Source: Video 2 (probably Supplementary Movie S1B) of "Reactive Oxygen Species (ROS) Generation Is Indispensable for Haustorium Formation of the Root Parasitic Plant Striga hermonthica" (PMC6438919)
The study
Striga forms an invasive organ, the haustorium, at the tip of its radicle (seedling root) when it senses host-derived chemicals such as DMBQ. The authors use dyes, inhibitors and enzymes to ask what part reactive oxygen species play.

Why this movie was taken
It belongs to a pair of time-lapses following hydrogen peroxide in living germinated seedlings, one with 10 µM DMBQ (A) and one without (B). From the file order this should be the one without DMBQ, the control, but no label in the frames confirms it. Left: confocal fluorescence of carboxy-H2DFFDA (20 µM for the DMBQ time-lapse, presumably the same here), green, used to report hydrogen peroxide, although it can also react with other reactive oxygen species. Right: the matching DIC transmitted-light view of the same field, with the seedling radicles. One frame every 30 min; the printed clock (h:min) runs from 00:00 to 22:30 in the usable frames. No scale bar.

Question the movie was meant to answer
Does the green signal change over about a day, when and where, and does the shape or growth of the radicles change?

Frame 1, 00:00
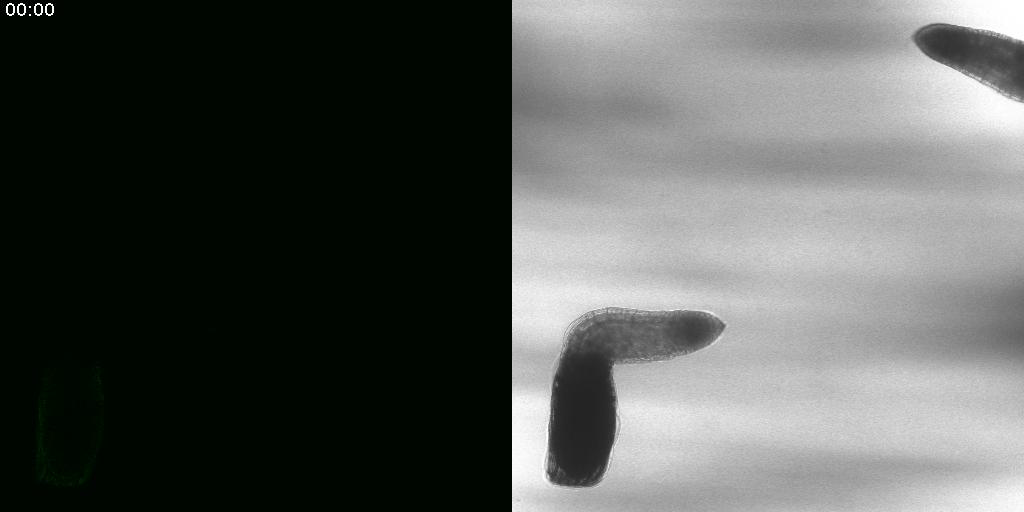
A germinated Striga seedling is little more than a dark seed coat holding a small food reserve and the radicle that has emerged from it. The radicle must find a host root within days. In other work, strigolactones from the host trigger germination. Quinones such as DMBQ then stop the tip elongating, swell its cortex and make epidermal cells grow out as haustorial hairs. Reactive oxygen species probably contribute: NADPH oxidases make superoxide, which becomes hydrogen peroxide, and peroxidases can use that peroxide to oxidise wall phenolics into quinone signals. Carboxy-H2DFFDA fluoresces once esterases trap it in living cells and oxidants convert it. If this is the control, it asks what the radicle does with no host cue.

At the start, the radicle is short and still in its non-parasitic form. It bends sharply just outside the seed coat, then runs straight to a smooth, tapered tip with no hairs or swelling. The dense tissue behind the tip is probably the meristem and cap, with small, cytoplasm-rich cells. A second organ, probably another radicle, enters the field with a similar pointed end. The radicle shows no detectable oxidised dye. The only faint signal outlines the seed coat, where autofluorescence or adsorbed dye could explain it as well as peroxide.

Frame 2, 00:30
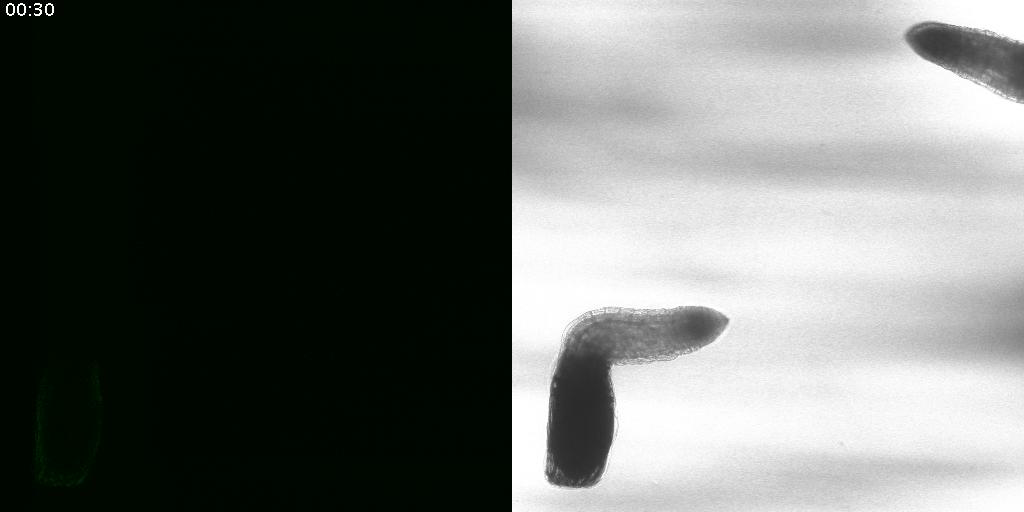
Both radicles seem to be elongating slowly, as expected for a rootlet still searching for a host. The first radicle's tip has moved forward by about a tenth of the radicle's width and tilted slightly, while its seed coat stayed in place, so growth or slight bending explains this better than drift of the whole seedling. The second organ's tip has advanced a little further, but its base is out of view, so sliding cannot be excluded.

The likely motor is expansion of cells just behind the meristem. Vacuoles take up water, and turgor stretches side walls loosened by acidification and expansins, pushing the tip ahead; seed reserves probably pay for this. Half an hour is too short for new divisions to add much length.

Both tips remain tapered and hairless, and neither radicle shows detectable oxidised dye. The seed coat's faint outline brightens by roughly a fifth, but the transmitted light brightens with it, so a change in illumination or focus explains this at least as well as peroxide. This early extension comes without a visible rise in dye oxidation in the radicles themselves.

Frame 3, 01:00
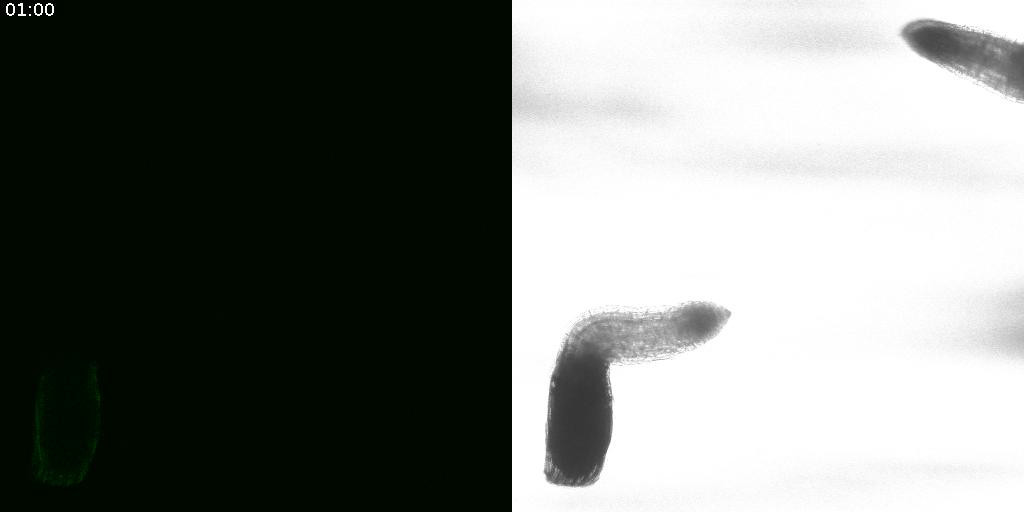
The radicle is now bending more than it lengthens. Its tip has swung away from the seed coat by about a tenth of the radicle's width, with almost no forward gain, while the seed coat has barely moved. Cells on the seed-coat-facing flank, behind the dense tip tissue, have probably expanded slightly more than those opposite. Uneven auxin flow could do this by loosening walls more on one side, but a small nutation, or passive tilting as the radicle lifts or settles, would look similar over one interval.

The second organ's tip has advanced slightly again, roughly along its own axis. Repeated movement in that direction favours elongation, although sliding is still possible.

Neither tip has grown hairs. The dense zone stands out more, but brighter transmitted light has washed out the flanks, so this is not evidence of swelling. Oxidised dye remains undetectable in both radicles. The seed coat's outline brightens by about another quarter, again together with the transmitted light, so this is weak evidence for peroxide there.

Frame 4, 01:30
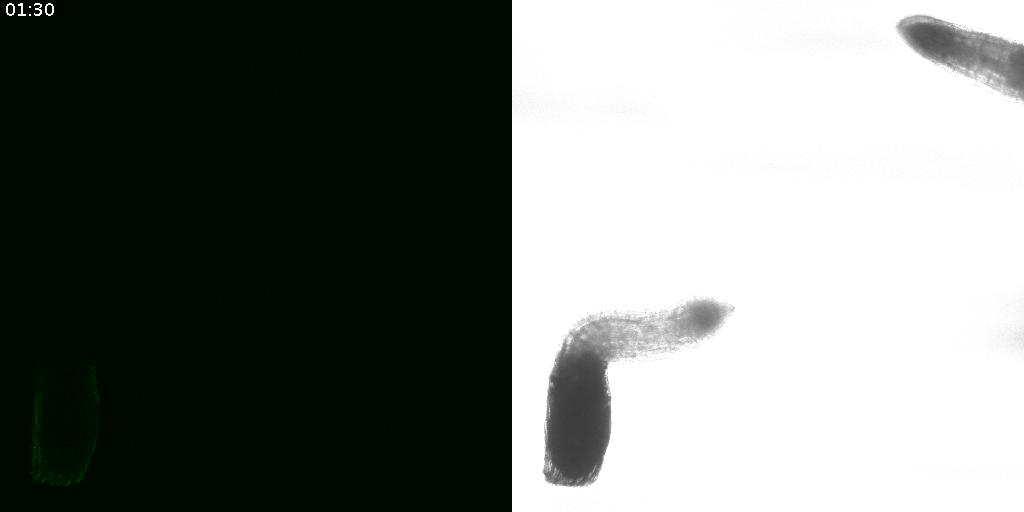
The radicle is both lengthening and bending, so the previous interval's near-pause did not last. Its tip has moved forward by roughly a tenth of the radicle's width, and swung away from the seed coat by a similar amount. The seed coat shifted very slightly the opposite way, so drift cannot explain the forward gain. The dense tip tissue advanced with the point, which places most of the new length behind it, where cells are probably enlarging as vacuoles fill. A swing repeated in the same direction favours unequal expansion of the two flanks over a single settling movement, though slow passive lifting remains possible.

The second organ's tip also advanced, by more than that small drift, so probably by growth.

Neither radicle has made hairs. The tip's sharper point and paler flanks follow brighter transmitted light, not a visible change in shape. Both radicles still show no detectable oxidised dye, so they continue extending without a measurable rise in the peroxide reporter.

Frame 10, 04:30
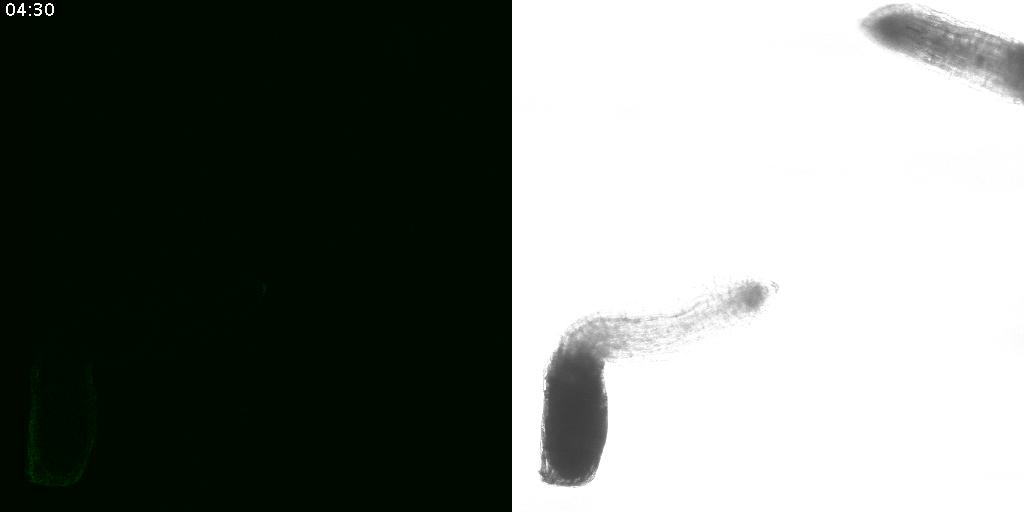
The radicle has kept elongating at a nearly steady pace, as expected of a rootlet that has received no signal to stop and build a haustorium. Over three hours its tip advanced by about one radicle width, while the seed coat shifted only slightly the other way. The dense tip tissue moved forward with the point and the bend at the seed coat held, so the new length lies between them, probably in enlarging cells behind the meristem. The far half also curves further from the seed coat, strengthening the case for unequal flank growth.

The second organ advanced nearly as far in its own direction, mostly late in the interval. Neither tip has hairs or clear swelling; the dense zone's apparent shrinkage is confounded by washed-out contrast.

A tiny fluorescent spot appeared at the first radicle's extreme tip at about 03:00, peaked at 04:00 and has already lost most of its brightness. It rides forward with small granules at the front of the cap, so it is probably a brief, local oxidation of dye in outer cap cells, perhaps ones that are loosening or damaged; such cells crossing the thin optical section, or autofluorescence, could look the same. The rest of both radicles stays at or barely above background, so elongation proceeds without a detectable tissue-wide rise in dye oxidation.

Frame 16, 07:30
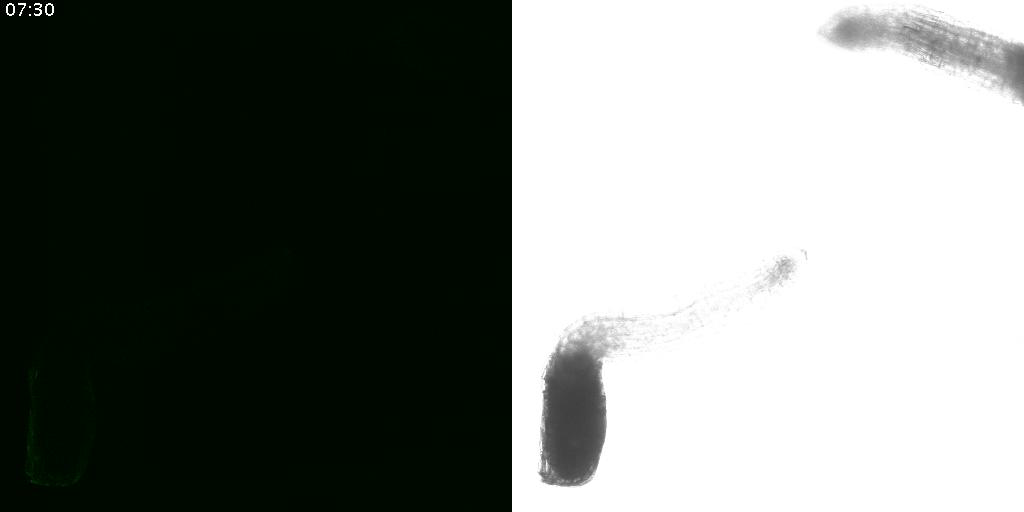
Both radicles are still elongating at a steady pace after more than seven hours, the searching growth expected without a host cue. The first radicle's tip advanced about one radicle width in three hours, as before, while its seed coat and basal bend stayed in place. Its far half kept turning from the seed coat, which favours sustained unequal flank expansion over passive settling.

The second organ advanced a similar distance while its dark base held still. This makes growth much more likely than sliding, and its tip is now starting to curve and to blur while the shaft stays sharp, so it is probably also leaving the focal plane. Neither tip shows hairs or swelling, though the flanks are badly washed out.

The granules at the first radicle's tip now form a thin arc that travels with it at a constant distance, so they probably mark the intact cap's front edge. The bright spot there dimmed through 05:30 and was gone by about 06:30, as a brief event in a few cap cells would be. An extremely faint signal now traces the first radicle. This could be low-level peroxide, slow dye loading or spontaneous oxidation, but there is no burst.

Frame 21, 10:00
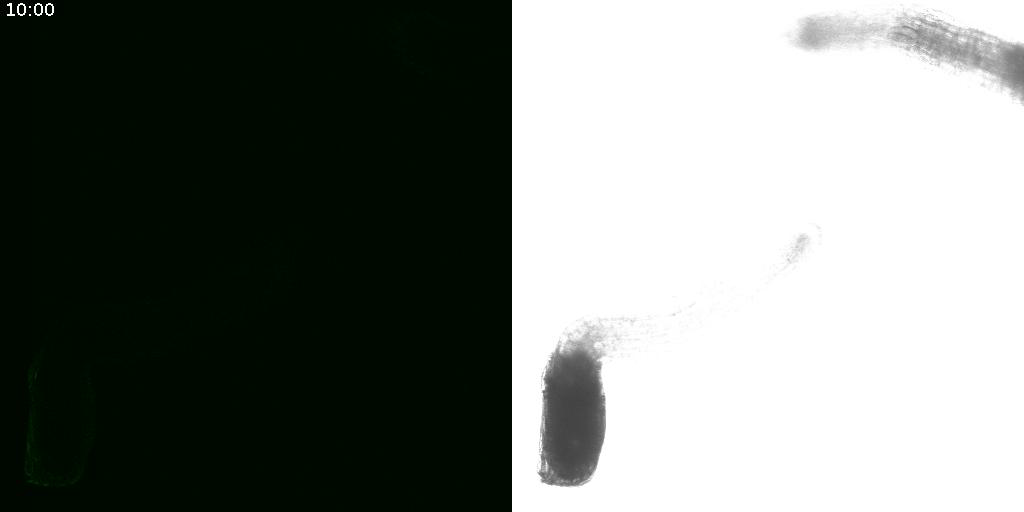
Both radicles keep elongating as rootlets without a stop signal would. The second radicle's older shaft holds still while its dense tip tissue moves steadily away, opening a longer pale stretch between them. This fits growth confined to the region behind the meristem, where cells are probably enlarging as vacuoles fill, and argues further against sliding. The pale stretch is blurred beside a sharply focused shaft, so its abrupt start probably marks where the radicle rises or dips out of the focal plane and not a boundary between tissues. That young stretch has also bent from the shaft's line, so its flanks are probably expanding unequally.

The first radicle's tip advances about two-thirds of a radicle width in two and a half hours, perhaps slightly slower than before. Its basal half stays fixed while its far end turns more steeply from the seed coat, so here too curvature is being added near the tip.

Neither tip shows hairs or obvious swelling; the first's fading, narrowing dense zone reflects overexposure. Oxidised dye remains low, but a faint rounded outline has appeared where the second radicle's focused shaft ends. A thin optical section through a tube leaving the plane would give this shape, so it probably reports dye near the surface of the shaft, not at the growing tip.

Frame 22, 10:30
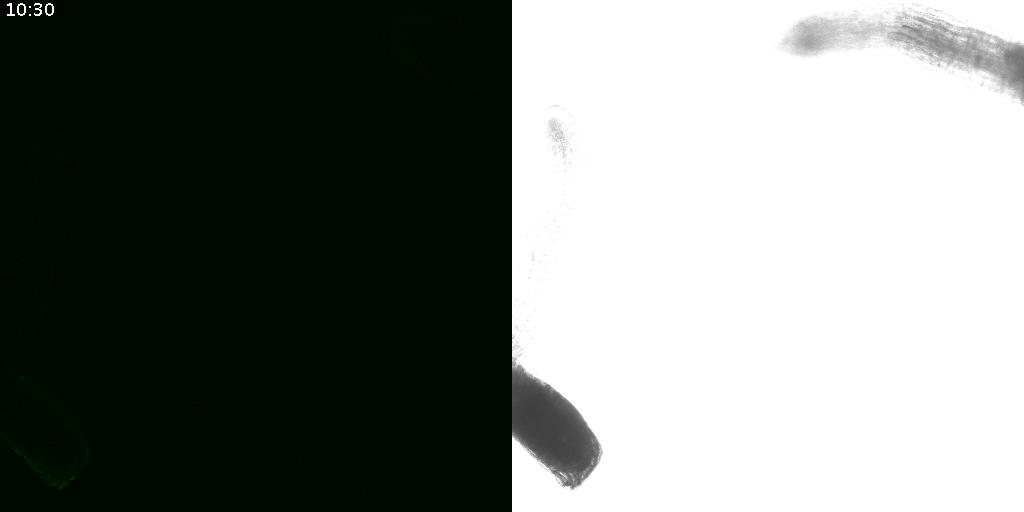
The first seedling has swung as a whole, a mechanical movement and not a growth response. Its seed coat and radicle turned together by roughly 45–50 degrees about the seed coat's far end, while the bend between them and the curve near the tip stayed much the same. Differential cell expansion would have changed those angles, and the radicle had been bending far more slowly. Probably the lengthening radicle built up strain against the surface until the seed coat's grip slipped, though a fluid current or disturbance could also have moved it.

The second radicle did not join the swing, so the stage did not rotate. Its tip advanced slightly and curved a little further, continuing its own growth. The first's elongation cannot be read reliably across this jump.

Neither tip shows hairs or clear swelling. The seed coat's faint fluorescent outline turned with it, so that signal belongs to the seedling. No peroxide-reporter flash accompanies the movement at this sampling.

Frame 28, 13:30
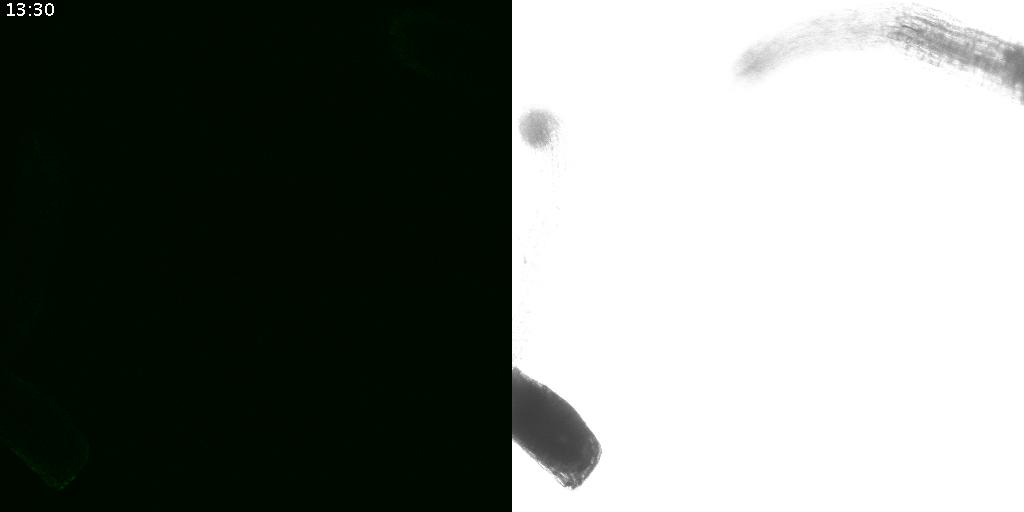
The first radicle's tip is probably turning up or down, out of the image plane. Its dense zone shortened from about 12:00 and became a dark, round disc by 13:30, as expected if light now passes lengthwise through the tip's small, cytoplasm-rich cells. Unequal expansion of the flanks would do this, continuing the earlier bending on a new axis, although the seedling's roll during the swing may have reoriented that curve. Early haustorial swelling could also look round, but the disc is only slightly wider than the radicle and bears no visible hairs, whereas in the companion DMBQ recording hairs already ring the tip within 4.5 hours. Its growth can no longer be judged from tip position, which moved mainly sideways.

The second radicle grows on, its tip advancing about one radicle width and curving further while its shaft stays fixed, so elongation has not stopped.

The first seed coat has stayed in its new position, making the swing a single slip. Oxidised dye is rising slowly: the rounded outline at the end of the second radicle's focused shaft is about three-quarters brighter than at 10:30 and the end of the first radicle's optical section is slightly brighter, while the seed coat dims. The opposite trends argue against a change in illumination alone. The rise is slow and weak, not a burst, and the parts of both tips outside the optical section cannot be judged.

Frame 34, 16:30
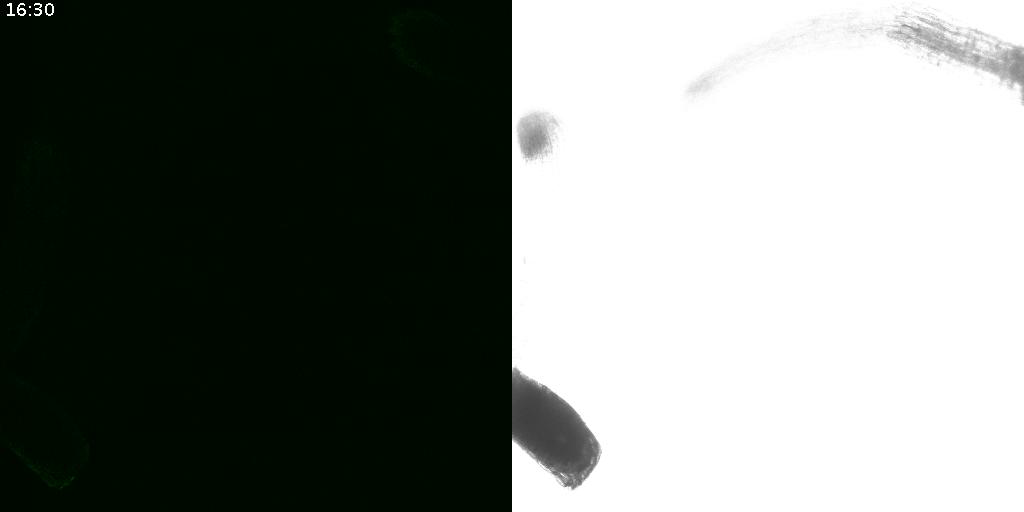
The second radicle is still elongating without slowing, as a rootlet without a host cue should. Its tip advances somewhat more than one radicle width in three hours while its older shaft stays fixed, lengthening the pale young stretch and its smooth arc. Its tip looks thinner mainly because contrast is fading.

The first radicle's tip is probably hooking back toward its seed coat after turning out of plane. The dense disc becomes oval, almost entirely by extending on its seed-coat side while the opposite edge barely moves; its darkest part shifts the same way, and cell files become visible. Continued unequal flank expansion would do this by tilting the meristem past end-on. Early swelling is not excluded, because the disc also widens slightly, but it would more likely spread to all sides, and no hairs appear.

Oxidised dye keeps building up slowly. The rounded outline at the end of the second radicle's focused shaft brightens by about 40%, and the end of the first radicle's optical section nearly doubles, while the seed coat stays level. Low-level peroxide in maturing cells or gradual dye loading and spontaneous oxidation could do this; there is no burst. The second radicle's growing tip shows almost no signal, but it lies out of the optical section, so its peroxide is untested.

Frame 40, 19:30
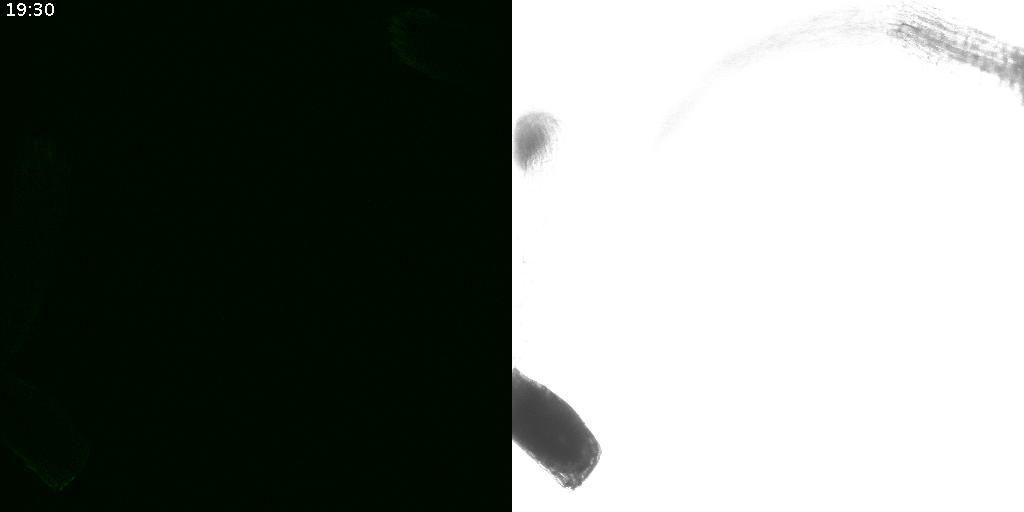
The second radicle is still elongating without slowing after more than nineteen hours, and it is also turning more strongly. Its tip advances a little more than one radicle width in three hours, and the newest stretch points more steeply away from the line of its older shaft, which stays fixed. The curve sharpens in the young tissue behind the tip, so cells on its outer flank are probably still expanding more than those on the inner flank. Its dense tip is nearly lost to overexposure, so neither fine hairs nor slight swelling can be ruled out there.

The first radicle's tip continues to extend slowly toward its seed coat while its opposite edge holds still. This lopsided change still fits hooking better than haustorial swelling, and no hairs appear on it.

Oxidised dye rises a little further, by about a third at the end of the second radicle's focused shaft and slightly at the end of the first radicle's optical section, while the seed coat dims a little. Slow accumulation of an irreversibly oxidised dye explains this without any burst. The stretch where the second radicle bends most lies out of the optical section, so the movie cannot say whether peroxide rises with curvature there.

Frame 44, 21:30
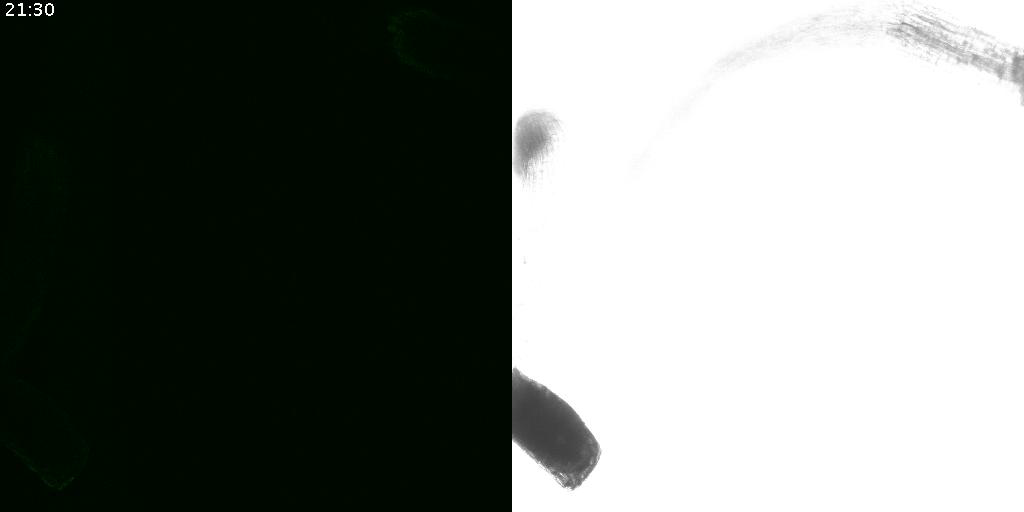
The second radicle is still elongating at full pace after more than twenty-one hours, so its cells probably still have the water, wall loosening and seed reserves needed to expand. Its tip advances close to one radicle width in two hours while its older shaft and established arc stay fixed. The new growth follows nearly the same heading as the young stretch just behind it, so its flanks may now be expanding more equally, although the tip is too faint to judge a small bend, fine hairs or each half-hour step.

The first radicle's dense zone reaches slightly further toward its seed coat, with clearer cell files, while its opposite edge barely moves. This still fits slow hooking, perhaps with the tip overlapping its own shaft, but part of the small gain could be changing contrast. No haustorial hairs appear.

The slow rise in oxidised dye has levelled off at the end of the second radicle's focused shaft and is barely detectable at the first radicle's end. Continued elongation therefore brings no visible burst in the tissue that the optical section samples; the second radicle's growing tip is not part of it.

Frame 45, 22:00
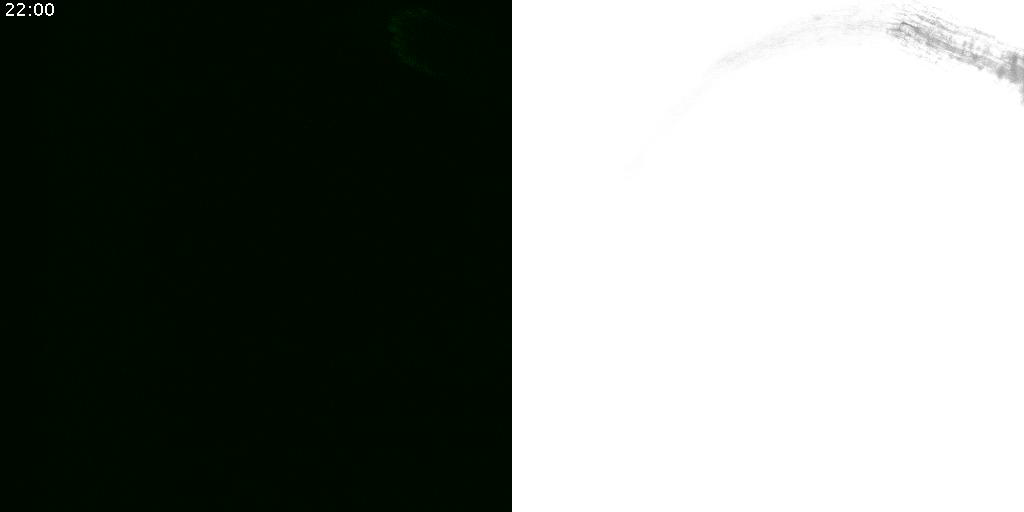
The first seedling has come loose and left the field, a mechanical loss rather than growth or death. Its seed coat and radicle vanish together within half an hour, in transmitted light and in fluorescence. A dense seed coat would still cast a blurred shadow if only out of focus, so it probably slid sideways past the nearby field edge. As in the earlier slip, strain from its lengthening radicle or a fluid disturbance could have freed it. In other work, haustorial hairs help attach the parasite to its host (PMC6726735); a hairless radicle probably has little grip. Whether its tip was hooking or slightly swelling must now stay unresolved.

The second radicle's shaft stays in place, so the stage did not shift. Its faint tip moves slightly sideways with no clear forward gain, perhaps nudged by the same disturbance; one interval this faint cannot show that growth stopped. The weak rounded outline of oxidised dye at the end of its focused shaft keeps its place and brightness, so the loss of its neighbour brings no burst there.

